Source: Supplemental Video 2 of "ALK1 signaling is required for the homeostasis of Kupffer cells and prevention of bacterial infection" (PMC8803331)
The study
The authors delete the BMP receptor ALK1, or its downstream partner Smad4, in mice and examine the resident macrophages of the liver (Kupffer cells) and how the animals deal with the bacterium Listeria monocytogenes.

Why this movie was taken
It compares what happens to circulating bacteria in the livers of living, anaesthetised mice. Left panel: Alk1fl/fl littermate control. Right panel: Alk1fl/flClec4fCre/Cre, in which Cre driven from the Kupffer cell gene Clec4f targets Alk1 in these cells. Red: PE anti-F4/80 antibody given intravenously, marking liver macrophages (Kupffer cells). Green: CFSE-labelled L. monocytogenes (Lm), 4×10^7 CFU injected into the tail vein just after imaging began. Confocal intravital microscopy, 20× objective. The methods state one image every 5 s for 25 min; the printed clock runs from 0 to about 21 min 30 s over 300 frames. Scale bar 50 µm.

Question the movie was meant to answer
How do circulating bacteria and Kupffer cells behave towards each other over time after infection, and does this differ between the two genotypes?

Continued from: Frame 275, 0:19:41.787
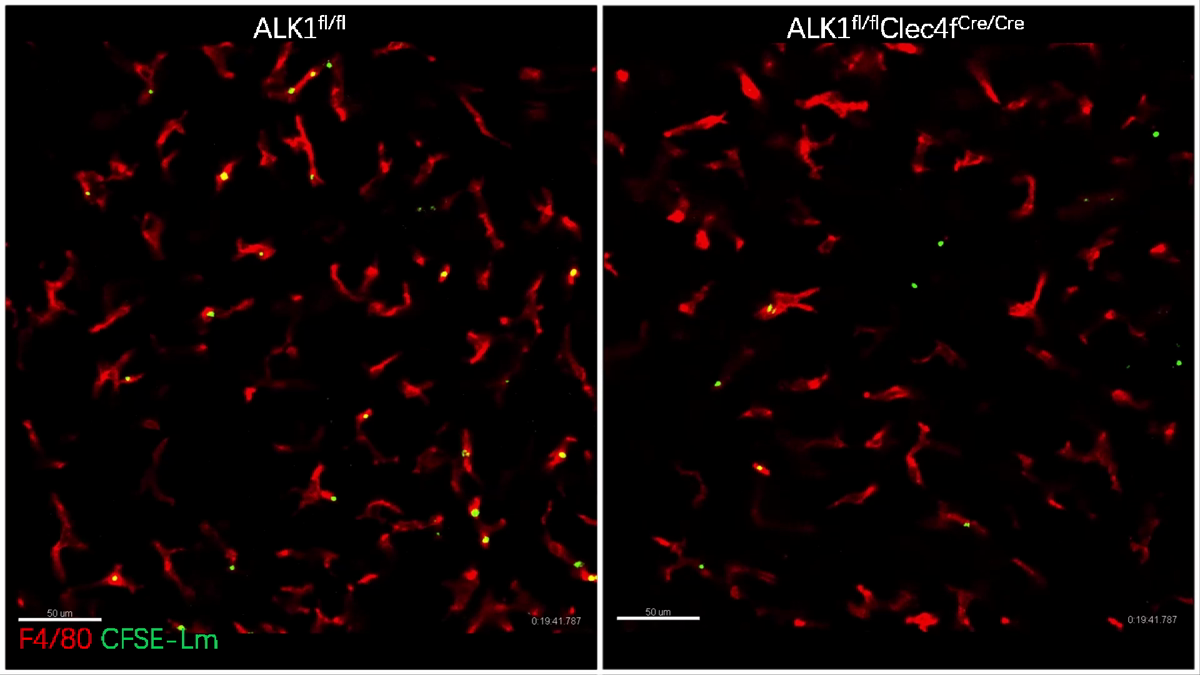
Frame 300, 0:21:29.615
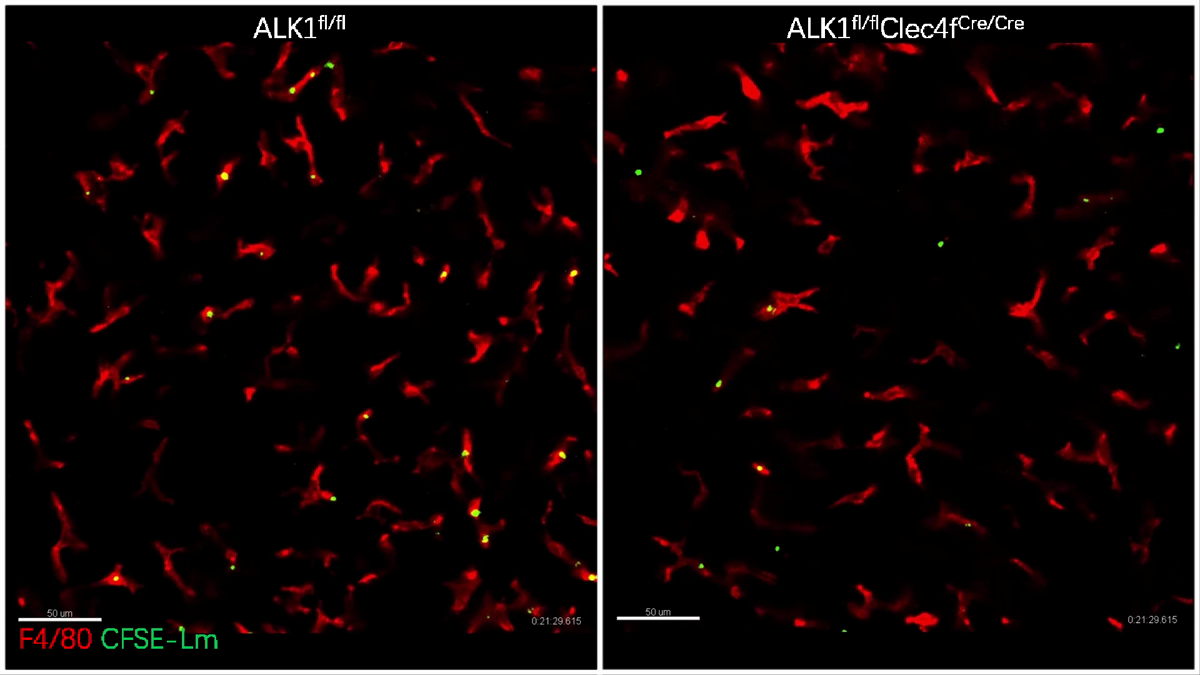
Control Kupffer cells end the movie still holding much of their catch, so their grip, whether surface adhesion or completed uptake, has lasted many minutes under flow. Of 27 bacteria clear on macrophages at 10:29, 18 are still bright in the same places; the rest have faded, mostly where F4/80 dims too. One beside a macrophage dims from about 20:16 and leaves only specks, through partial release or a focus change. An isolated bacterium appears briefly, so control blood is probably depleted rather than sterile.

In the ALK1-targeted liver, bacteria still come and go: the one newly seen at 19:41 was gone by 19:59, brief visitors follow, and others appear between macrophages at the end. They are now rare, however, at about 0.3 per image against 0.2 in control, so this blood too has probably been largely cleared, with much of the catch made outside this field or by other cells. Its macrophages keep their clearest bacteria, though one spot has dimmed. Of those away from F4/80, one stays fixed, another shifts a few micrometres, and a third moves and shrinks.

Overall, ALK1 loss probably makes stable capture less frequent without abolishing it. In other work, liver macrophages in mice whose stellate cells lack BMP9/10 almost lose CRIg and other Kupffer markers (PMC11509670), so missing receptors are a plausible cause. One field per genotype, without measured flow or cell identity, cannot separate this from altered macrophage number or maturity, nor show killing.

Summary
Kupffer cells filter blood by holding bacteria against sinusoidal flow. At 0:00 both livers had F4/80-positive macrophages and almost no CFSE signal. Control captures began at about 0:30, and by 2:43 control macrophages held about 14 *Listeria*. The count rose to roughly 27 by 10:29, partly because a focal shift revealed loaded macrophages, and the cells then mostly held. Brief visitors, seen for only one or two images, were equally common in both livers at first (about 1.7 per image to 2:43). By 8:11–10:29 they had fallen to about 0.4 in control but stayed near 1.5 in the targeted liver, so control blood was probably cleared sooner. They became rare in the targeted liver only later.

ALK1-targeted macrophages held two lasting bacteria at 5:27 and five at 12:47. In the first eight minutes about a third of new contacts on control macrophages lasted a minute, against about one in eight on targeted ones; some of these overlaps will be chance passage. Once firm, attachment usually lasted in both livers, so the weak step is probably converting contact into stable adhesion. Late CFSE gains and losses on macrophages in both livers often followed focal drift. Macrophages captured with little visible migration, as expected if flow delivers the bacteria. The movie cannot separate surface binding from engulfment, nor show killing.

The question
The movie answers this partly. It clearly shows different behaviour in these two fields: control Kupffer cells capture early, accumulate and retain *Listeria*, whereas ALK1-targeted macrophages hold few while bacteria keep coming and going. The frames at 2:43 and 10:29 show this best, before focal drift in the targeted liver becomes strong. 21:29 shows retention in control, with about two thirds of the bacteria clear at 10:29 still bright. Broken contacts come from the intervening frames (8:11–8:30 and 15:31–16:27).

Reduced capture is the likeliest reading, because similar numbers of bacteria entered both fields early on. The cause remains open: in other work, losing stellate-cell BMP9/10 almost removes CRIg from liver macrophages (PMC11509670), but receptors were not imaged here. Flow speed and macrophage number were not controlled, focus drifted in both livers, there is one field per genotype, and the control shown lacks Cre.

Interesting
1. Some *Listeria* stayed for minutes away from visible F4/80, especially in the targeted liver, where one crept about 25 µm in 12 minutes, rocking to and fro. Endothelium or a crawling unlabelled cell might be a secondary trap. Macrophages hidden out of plane are another possibility: held bacteria stayed visible when their own macrophage faded. The persistence is certain, the holder is not. Test with z-stacks and endothelial, neutrophil and platelet labels.

2. In the targeted liver, one bacterium left a macrophage's tip at about 14:31 and moved about 19 µm in 40 seconds to a neighbour, where it stayed until about 16:27. A control bacterium similarly moved about 20 µm along its macrophage between 9:42 and 10:04. Loosely held bacteria might roll between footholds before binding firmly. The first movement was followed almost frame by frame, but its mechanism is a guess. Test with faster imaging, labelled plasma and receptor or complement blockade, measuring dwell times.

3. Some macrophages took more than one *Listeria* while many neighbours took none, in both livers. Local flow, position along the sinusoid or receptor level could make certain cells better traps. Sharing is visible, but non-random capture is unproven. Test by comparing per-cell counts with a random model, alongside CRIg staining and mapped flow.

